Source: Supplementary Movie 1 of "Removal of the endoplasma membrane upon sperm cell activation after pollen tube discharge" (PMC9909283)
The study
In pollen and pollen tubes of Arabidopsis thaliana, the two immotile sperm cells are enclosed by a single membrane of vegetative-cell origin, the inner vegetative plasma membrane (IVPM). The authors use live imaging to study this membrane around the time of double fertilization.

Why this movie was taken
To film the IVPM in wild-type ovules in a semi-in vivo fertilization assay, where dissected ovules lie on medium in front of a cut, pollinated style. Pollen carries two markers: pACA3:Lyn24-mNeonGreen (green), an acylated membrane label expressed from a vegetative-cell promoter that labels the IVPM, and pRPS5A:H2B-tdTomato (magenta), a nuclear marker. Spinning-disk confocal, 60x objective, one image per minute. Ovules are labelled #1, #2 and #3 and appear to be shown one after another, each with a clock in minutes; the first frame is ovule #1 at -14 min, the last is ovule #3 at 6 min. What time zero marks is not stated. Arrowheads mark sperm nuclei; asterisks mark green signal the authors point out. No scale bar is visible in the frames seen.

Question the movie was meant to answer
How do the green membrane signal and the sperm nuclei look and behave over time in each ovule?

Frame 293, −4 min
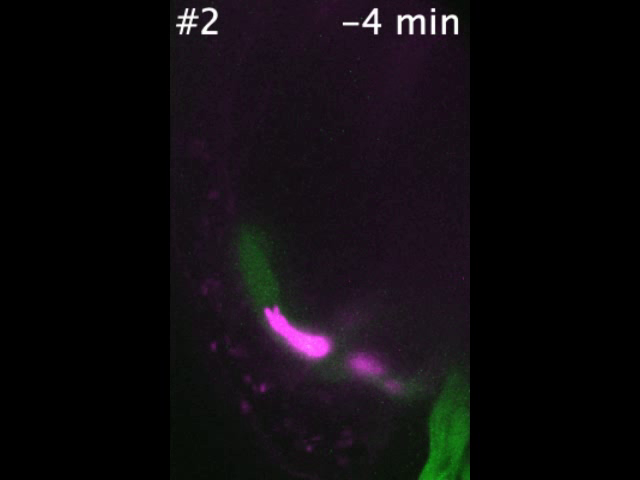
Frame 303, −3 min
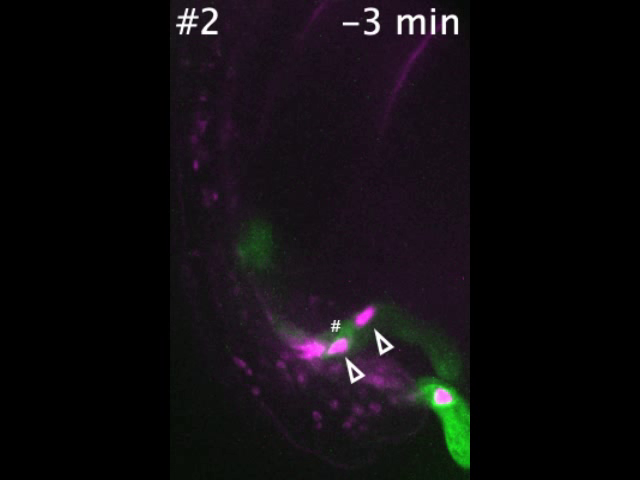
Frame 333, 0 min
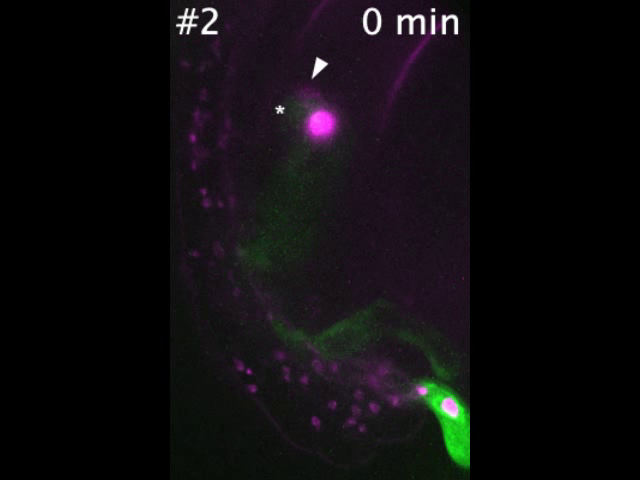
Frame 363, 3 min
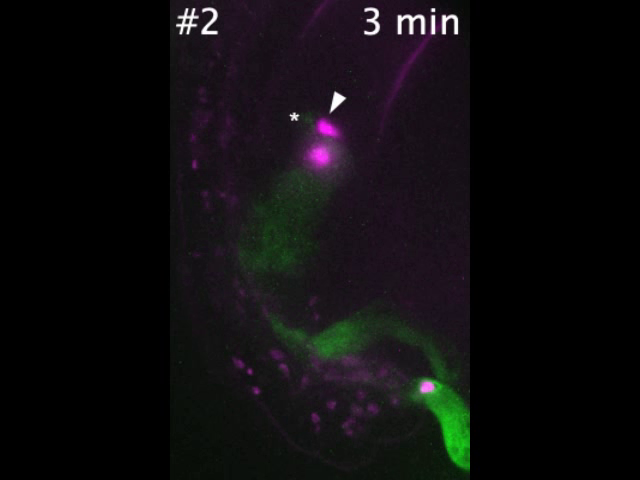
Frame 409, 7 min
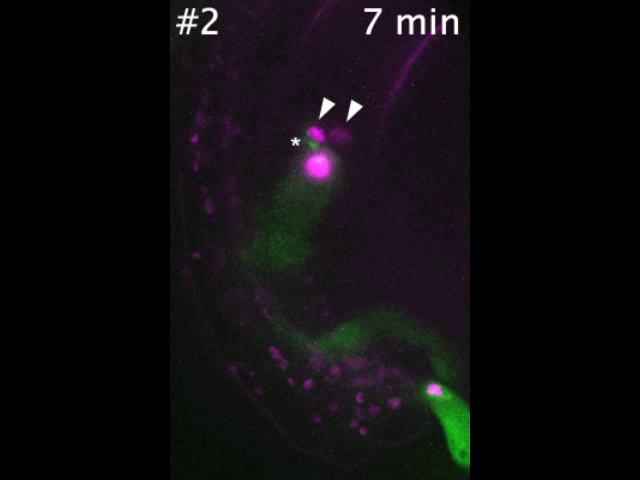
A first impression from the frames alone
The IVPM appears to open within about a minute of discharge, minutes before the sperm separate. Seen: at -1 min Lyn24 surrounds the visible sperm nucleus. By 1-3 min the outward side has no rim and label lies only beside the asterisk. In #1, separate irregular Lyn24 pieces sit beside the nuclei from 1 min, while the sperm part only at 8-9 min. Known: an intact vegetative membrane would stand between sperm and female gamete membranes. Inference: IVPM opening belongs to the burst or its immediate aftermath, not to gamete fusion. The trigger could be mechanical shear, an ionic or pH change, or a lytic activity. Labelled tube cytoplasm before discharge and focus changes weaken the before/after contrast.

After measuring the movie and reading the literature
Sperm wrapping seems open soon after tube burst
In one of three filmed ovules the green-marked membrane around a sperm is gone from its outer side one minute after the pollen tube bursts, and in another it lies in pieces, minutes before the sperm move apart; the source paper already reports this.

What is missing comes first: no z-stacks through discharge, no sperm-membrane or fusion marker and no sub-minute timing exist for these ovules. Cause, mechanism and order relative to fusion are therefore untested, and axial defocus cannot be excluded.

Flowering-plant sperm travel wrapped in a membrane from the pollen tube, the IVPM. The first reader proposed that it opens at discharge, minutes before the sperm separate.

In ovule #2 green surrounds the sperm nucleus in 8 of 8 sectors at -1 min (76-110, background 16). At 1-3 min the upper-right side is nearly bare (18-24). Blurring the earlier image did not reproduce this, and an added ring of +20 would have been detected in every sector; a ring of +10 might be missed. Two corrections apply. At -1 min no thin rim is resolved. And most of the green left on the other side is no brighter than its surroundings, so it may be spilled cytoplasm; only faint strands suggest membrane pieces.

The other two ovules help in part. Ovule #1 shows clear separate pieces from 1 min while the nuclei stay together to 8 min and are apart at 9 min, but no sperm is visible before discharge. Ovule #3 shows a closed ring before discharge, then rim contrast in only 2-3 of 8 sectors around the arrowed nucleus; yet green remains above background in 7-8 of 8 sectors and no pieces are clear. So a bare side is seen in 1 of 3 ovules, clear pieces in 1 of 3, and loss of ring contrast in 2 of the 2 with a 'before'.

Rapid opening or breakdown is the best explanation, about 80% with the paper's data and about 65% from this movie alone. The main rival, cytoplasm loss with focal change, gets about 15%.

The source paper already makes the claim: abstract, results (intact before discharge in 5 of 13 ovules, fragmented or ambiguous within a minute), the legend naming this transition in #2 and calling #3 less evident, Figures 1 and 2, and Supplementary Figure 1. Its in vitro bursts fragmented in 9 of 13, and stayed intact in the 4 whose sperm were not released. It also proposes similar triggers. It is the nearest paper I opened, and only per-sector numbers are new. A directional 'peeling' reading rests on 1 of 3 ovules and cannot be separated from cytoplasm. Searches found nothing closer in the open collection. The score is low because the finding is the paper's headline.

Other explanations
1. Loss of labelled cytoplasm plus focal-plane change, IVPM still present but dim (about 15% as the whole explanation). For: filled, not ringed, image at -1 min in #2; softer nuclei after discharge; all-round green persists in #3. Against: lateral blur leaves the shell at 71-102 and a +20 ring would be seen in 8/8 sectors in #2; discrete pieces in #1. A remnant ring of +10 or less, or axial defocus, is not excluded.
2. The Lyn24 marker leaves a continuous membrane (about 5%). For: a lipid-anchored marker does not prove membrane continuity or rupture. Against: compact lasting pieces in #1 and in vitro.
3. IVPM already open inside the tube: unlikely; ring in #3 at -3 and -1 min and 21 lre-4 tubes.

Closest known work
PMC9909283 (source, opened): the nearest paper; same movie, claim, timing, order and largely the same candidate triggers. Left as new: only the per-sector numbers, not a biological finding.
PMC12392945 (2025 review, opened around key words): calls it the peri-germ cell membrane, citing Sugi et al. 2024 (PMC12582372, could not be opened).
PMC9729840 (opened around key words): describes the IVPM around the sperm pair, in the passage read.
Gilles et al. 2021 (maize IVPM dissociation): not opened; known through the source text.

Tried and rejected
Repeated frames: about 10 copies per image, so run lengths are no evidence. Display change in #2: background constant at 16. #3 brightens between -4 and -3 min, so levels there were compared only within an image. Thin rim at -1 min in #2: not resolved. 0 min of #2: defocused. Lateral blur as cause: rejected in #2. Withdrawn from my first version: 'one-sided label in 3 of 3 ovules'. It pooled arrowed and unarrowed bodies in #3 and used the lower body of #1, which is unarrowed at 1 min and may be or include the vegetative nucleus. The 12-sector test gave all-round green and 'ridge' scores up to 0.83 for the unarrowed #3 body, against my reading; its #1 output was cut off and was redone.

